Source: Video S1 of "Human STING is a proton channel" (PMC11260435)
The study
The authors use cultured human cells and purified protein to ask how STING, an innate immune receptor that moves from the ER to the Golgi and endosomes when activated, is linked to its functions other than interferon induction. Part of the work tests whether pH inside organelles is affected by STING ligands.

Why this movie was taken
It compares three treatments side by side in live BJ1 cells (hTERT-immortalised human fibroblasts): DMSO (left, vehicle), 1 µM diABZI, a STING agonist (middle), and 1 µM diABZI with 10 µM C53, a compound that binds STING's transmembrane domain (right). Cells express a reporter targeted to the cis/medial Golgi by fusion to MGAT: SEP, which is brighter at higher pH, joined to pH-insensitive mRuby3. Yellow shows the SEP/mRuby3 ratio (higher ratio means higher pH); magenta is Hoechst (nuclei). Confocal imaging, one frame every 10 min from 0 to 60 min, 7 frames. Scale bar 20 µm.

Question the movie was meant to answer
Does the Golgi reporter ratio change over an hour in each treatment, and do the three treatments differ?

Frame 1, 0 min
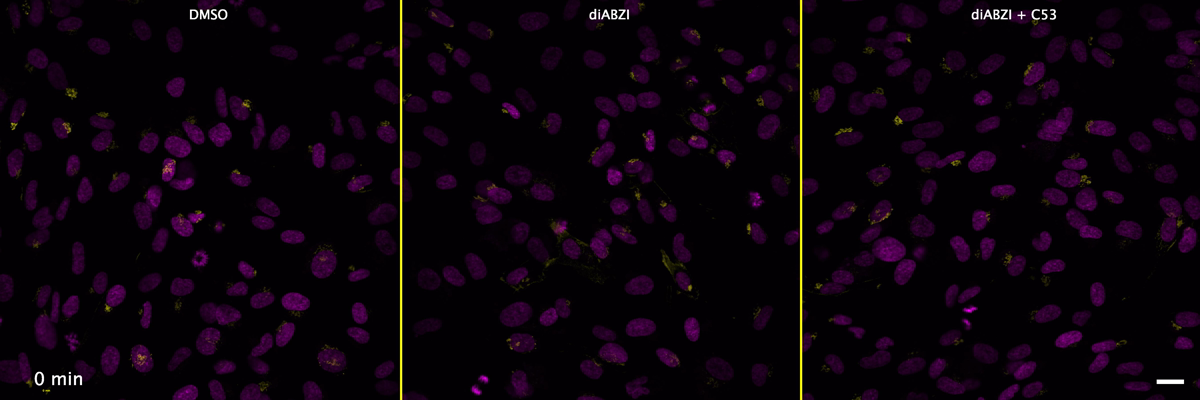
These fibroblasts keep the lumen of their Golgi mildly acidic, and the experiment asks whether activating STING disturbs that. In other work, Golgi pH reflects a balance: V-ATPases pump protons in, counter-ions offset the charge, and acid leaks back out (PMC8429400). The MGAT fusion places SEP in the cis/medial lumen, where acidity quenches it while mRuby3 stays steady, so the ratio reports pH largely independently of reporter amount. STING rests in the ER. diABZI binds its cytosolic ligand-binding domain and, in known biology, sends it through the Golgi. C53 occupies the transmembrane domain; in other work it blocks STING-mediated proton flux, but given together with the agonist it also keeps STING from reaching the Golgi (PMC10897221), so the third condition tests both steps at once.

At 0 min the Golgi looks similarly acidic in all three populations: the ratio is low, in compact, ribbon-like patches beside or over the nuclei, the usual juxtanuclear Golgi. Many nuclei have no visible patch, perhaps because an acidic lumen leaves the ratio below what the display shows, or because of weak expression or a Golgi outside the focal plane. In the diABZI field, a few cells also carry signal along their edges and thin processes, perhaps overexpressed reporter that has escaped the Golgi; this precedes any visible response. Condensed or separating chromosomes in each field show that some cells are dividing. This is the baseline for each treatment.

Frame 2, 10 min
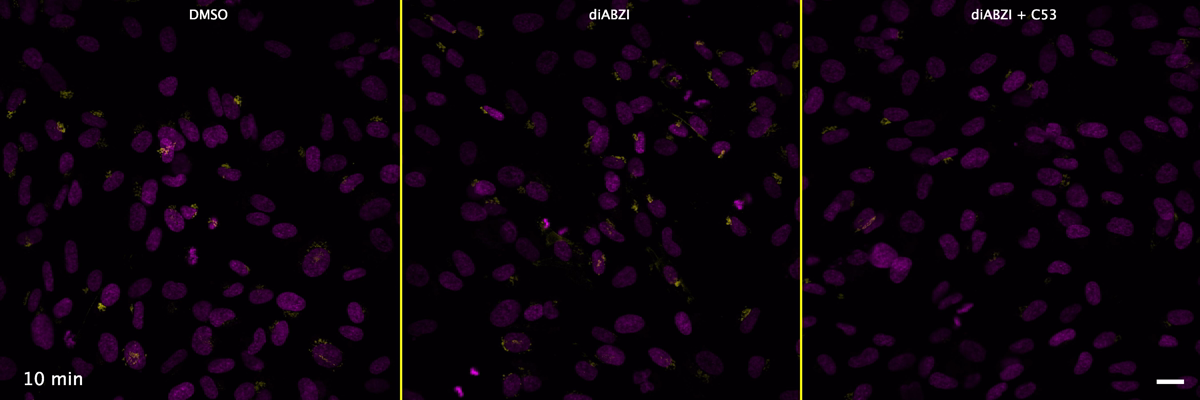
Ten minutes in, diABZI has not visibly raised Golgi pH. The ratio in its juxtanuclear patches is still low and close to DMSO, where most patches persist beside the same nuclei. A lag would fit the route: in other work, activated STING must first leave the ER in COPII carriers, and in U2OS cells it is concentrated at the Golgi about 30 min after cGAMP (PMC10897221). It can be faster, because in this study's companion movie tagged STING already gathers over the Golgi at 5–10 min while SEP there brightens. The lag seen here may therefore also reflect less STING or slower drug arrival. Several cells in the diABZI field are meanwhile separating their chromosomes.

The diABZI + C53 cells differ slightly. Beside many of the same nuclei, the Golgi patches have become fainter and smaller, and some are no longer visible. A more acidic lumen would lower the ratio, but whole patches dropping out alongside slightly dimmer, less sharp nuclei fits a small focus shift at least as well, so I would not yet credit C53 with acidifying the Golgi. The edge and process signal in the diABZI field has also weakened, so it is not an early response there.

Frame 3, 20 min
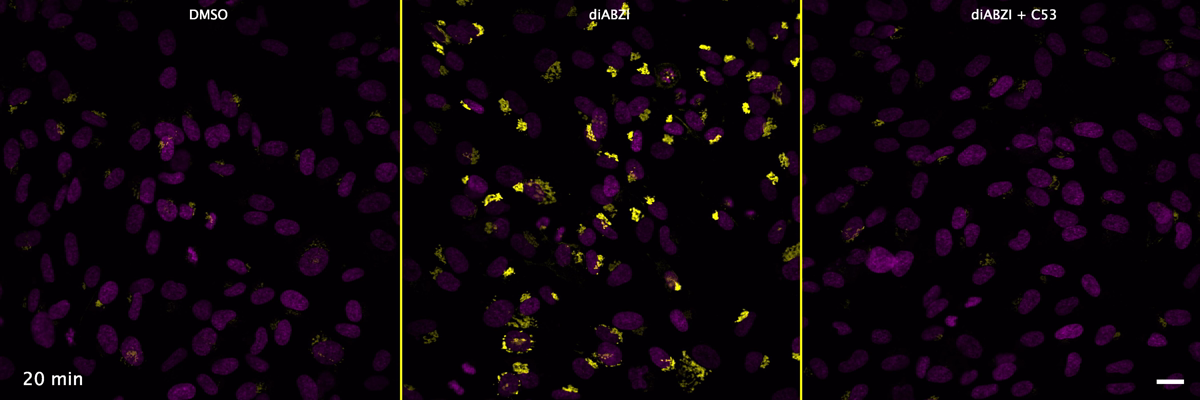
Between 10 and 20 min the Golgi lumen of most diABZI-treated cells loses acidity. The area with a clear SEP/mRuby3 ratio grows more than sixfold, while DMSO cells stay low. Where a dim juxtanuclear ribbon was visible before, it brightens in place; roughly a third of the bright ribbons had no visible signal, so their reporter was probably hidden by an acidic lumen. This looks like a pH change within an existing Golgi, not a relocated reporter. The delay, then the sharp rise, fits STING having to reach the Golgi first, though STING itself is not seen here. Cells differ in how far they have risen, probably through differences in STING level or arrival time. The thin process signal and most newly separated daughter cells remain low, yet a rounded cell with condensed chromosomes brightens at its centre, so mitosis does not exclude a rise.

With C53 added, the ratio stays low; some patches that faded at 10 min are visible again, which supports a focus shift then. C53 prevents the rise, perhaps by blocking a proton path through STING's transmembrane domain, but equally by stopping STING from reaching the Golgi, as co-treatment does in other work (PMC10897221). Reduced V-ATPase pumping also remains possible as the cause of the rise.

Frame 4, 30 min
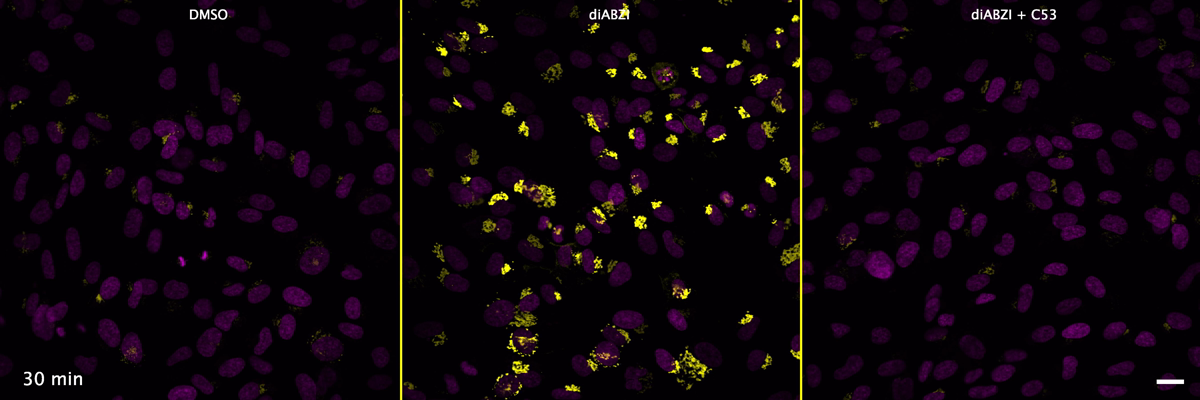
The Golgi of diABZI-treated cells stays de-acidified, and the response has shifted from a steep rise to slower catching-up. Ribbons that were already high at 20 min remain high, while several intermediate ones climb further, including a large, open Golgi beside a compact one that responded earlier. A few neighbours are still low. This spread suggests that cells cross over on their own schedules or settle at different levels, probably set by how much STING has reached each Golgi. A sustained ratio suggests a new balance, with proton leak persistently offsetting pumping, although the brightest patches are display-saturated in part and may hide further change.

Two pairs of daughter cells, whose chromosomes were separating at 10 min, now have brighter Golgi patches; a third pair is at an intermediate ratio and a fourth is still barely visible. Young cells are therefore not exempt. ER export is known to pause in mitosis, which could explain a lag, but the rounded mitotic cell brightens further, at its centre and more weakly through its cytoplasm, so that pause cannot be the whole story unless STING arrived before it.

DMSO and diABZI + C53 cells stay low, so C53's block is holding rather than merely delaying the response by ten minutes. One DMSO cell has separated its chromosomes, so division continues there.

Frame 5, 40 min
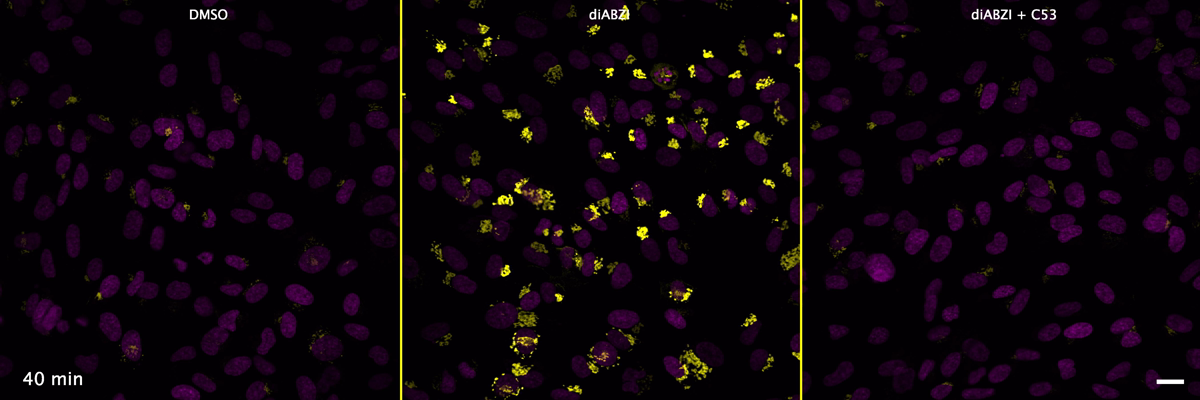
The Golgi of diABZI-treated cells has settled into a sustained, less acidic state. Most bright ribbons neither climb further nor recover between 30 and 40 min, and the slight dimming of a few percent is no larger than a focus shift or bleaching would give. Holding this level probably requires a persistent proton leak or weakened pumping, since a brief leak should let V-ATPases re-acidify the lumen. STING is known to move on to endosomes later, but no recovery of Golgi pH is visible yet.

The clear exceptions are two pairs of recent daughters, whose Golgi patches grow larger and brighter, as expected if their Golgi is reassembling while STING arrives late. A third pair stays intermediate and a fourth shows only faint patches, so a recent division does not set one outcome. Several other cells also stay at the same intermediate or low ratio, which favours differences in final balance as well as timing, perhaps through STING level.

DMSO and diABZI + C53 cells remain low, so C53 still blocks the rise at 40 min.

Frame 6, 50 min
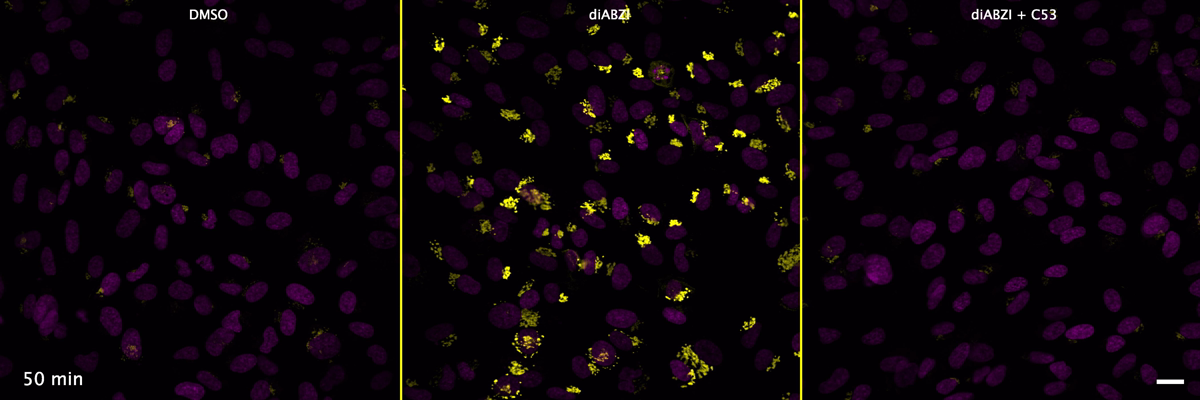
The Golgi of diABZI-treated cells holds its new, less acidic state for another ten minutes. Most ribbons that were bright at 40 min remain bright, apart from a few percent of dimming, and neighbours at an intermediate ratio mostly stay intermediate, which supports cells having different set points rather than all moving toward one. Several ribbons bend, loosen or wrap differently around their nuclei, as living Golgi do, but there is no general dispersal, so the pH change persists without visible collapse of the organelle. The leak, or weakened pumping, is probably still active, because re-acidification would be expected if it had stopped.

The two late-responding pairs of daughters have clearly stopped climbing; one daughter now has a more compact Golgi beside its nucleus. The rounded cell, present since early in the response, still has condensed chromosomes arranged around brighter central spots and weak signal spread through its cytoplasm. This is consistent with Golgi dispersal in mitosis. About thirty minutes without alignment makes a stalled mitosis plausible, and a dying cell is also possible.

DMSO and diABZI + C53 cells stay low, so C53's block lasts to 50 min.

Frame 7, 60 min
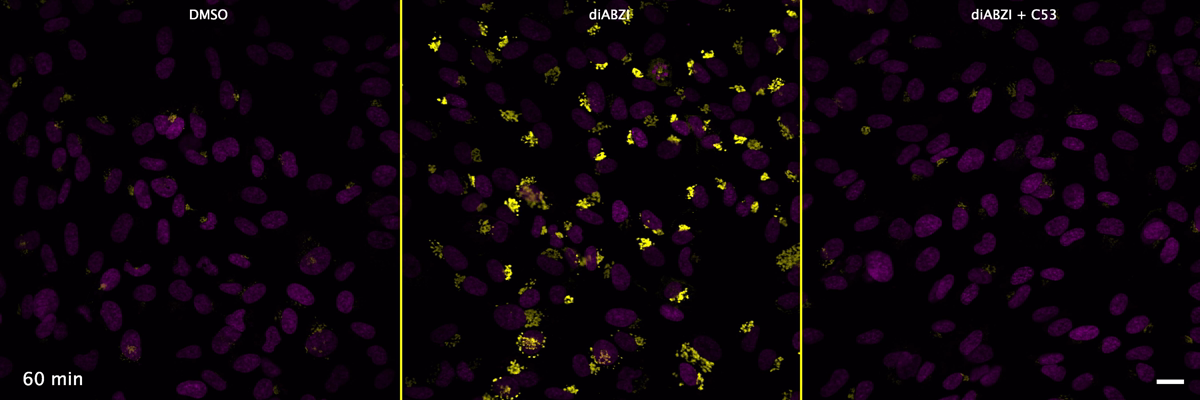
The diABZI-treated cells end the hour with their Golgi still de-acidified. Most bright juxtanuclear ribbons stay bright and intermediate ones stay intermediate. Most ribbons are now slightly dimmer than at 30 min, typically by about a tenth, but DMSO patches have dimmed by a similar fraction, so this is not evidence of recovery. Forty minutes after the steep rise, proton leak still appears to offset pumping, or pumping remains weakened. One seemingly continuous Golgi resolves into a brighter and a dimmer patch beside different nuclei, probably two neighbouring cells, which supports cell-specific set points. Ribbons still rearrange without general dispersal.

The rounded cell keeps its chromosomes clumped around a central reporter focus, with no sign of alignment or separation for at least 40 min, so slow or stalled mitosis is plausible.

DMSO and diABZI + C53 cells remain low, so C53 blocks the rise throughout. That points to STING's transmembrane domain, perhaps as a proton path itself: other work finds C53-sensitive proton flux through STING in vitro. The same work finds that C53 given with the agonist keeps STING from the Golgi (PMC10897221), so this movie cannot separate direct conduction from blocked trafficking or from changed V-ATPase activity.

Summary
Fibroblasts keep their Golgi lumen mildly acidic by balancing V-ATPase pumping against proton leak, and STING activation shifts that balance. At 0 min, all three populations have a low SEP/mRuby3 ratio in juxtanuclear Golgi ribbons. At 10 min, diABZI has not visibly changed it, a lag that fits STING's known ER-to-Golgi journey, though STING is not imaged here. Between 10 and 20 min, the Golgi of most diABZI-treated cells loses acidity steeply while staying in place, and many Golgi that were too dim to see become visible. By 30 min, some slower cells partly catch up. From 40 to 60 min, the less acidic state persists, with a dimming of about a tenth that DMSO patches share, and none of the general return to baseline expected if the leak had simply stopped. DMSO cells stay low throughout, as do cells given diABZI with C53. C53 therefore blocks the pH change, which points to STING's transmembrane domain, either as a proton path or because C53 given with the agonist keeps STING from the Golgi, as other work reports (PMC10897221).

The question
Yes: the ratio rises with diABZI, and the treatments differ. The diABZI-treated Golgi is low at 0 and 10 min, strongly raised by 20 min, and still raised at 60 min. DMSO and diABZI + C53 remain low in every frame, with slight dimming rather than any rise; the C53 drop at 10 min partly reverses and is probably focus. The movie answers this clearly as a qualitative comparison. It answers only partly how large the change is, because there is no pH calibration, the brightest patches are partly saturated, and each treatment has one field. It does not show the mechanism: STING position, V-ATPase activity and C53 alone are not tested here. The companion movie shows tagged STING gathering on the Golgi while SEP brightens, in one cell and without C53. Adding C53 after STING has arrived would separate blocked conduction from blocked trafficking.

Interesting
1. Golgi ratios stay uneven between neighbouring diABZI-treated cells from 30 to 60 min, and tracked ribbons largely keep their rank. Cells may differ in STING level or leak-to-pump balance. I am confident of the spread, less so of its cause. Tagging STING at endogenous level and correlating its Golgi amount with calibrated pH in single cells would test it.

2. Golgi remodelling may accompany the pH change but is too fine to establish here: ribbon spread and granularity hardly change from 30 to 60 min. In the companion movie, reporter-filled Golgi elements become rounder, some with hollow centres, by 25–30 min, and other work describes swollen Golgi stacks about 30 min after STING activation (PMC10897221). Confidence is low for this movie. Z-stacks at super-resolution over several hours, with separate channels and STING and Golgi markers, would help.

3. Two pairs of daughter cells responded late, with Golgi patches brightening at 30–40 min; a third pair reached only an intermediate ratio and a fourth stayed faint, while a mitotic cell brightened from 20 min. Post-mitotic Golgi reassembly or paused ER export may delay STING's arrival, but cannot explain all of these. Confidence is moderate to low, with only a few cells. Adding diABZI to synchronised cells and timing STING arrival and pH from anaphase would test it.

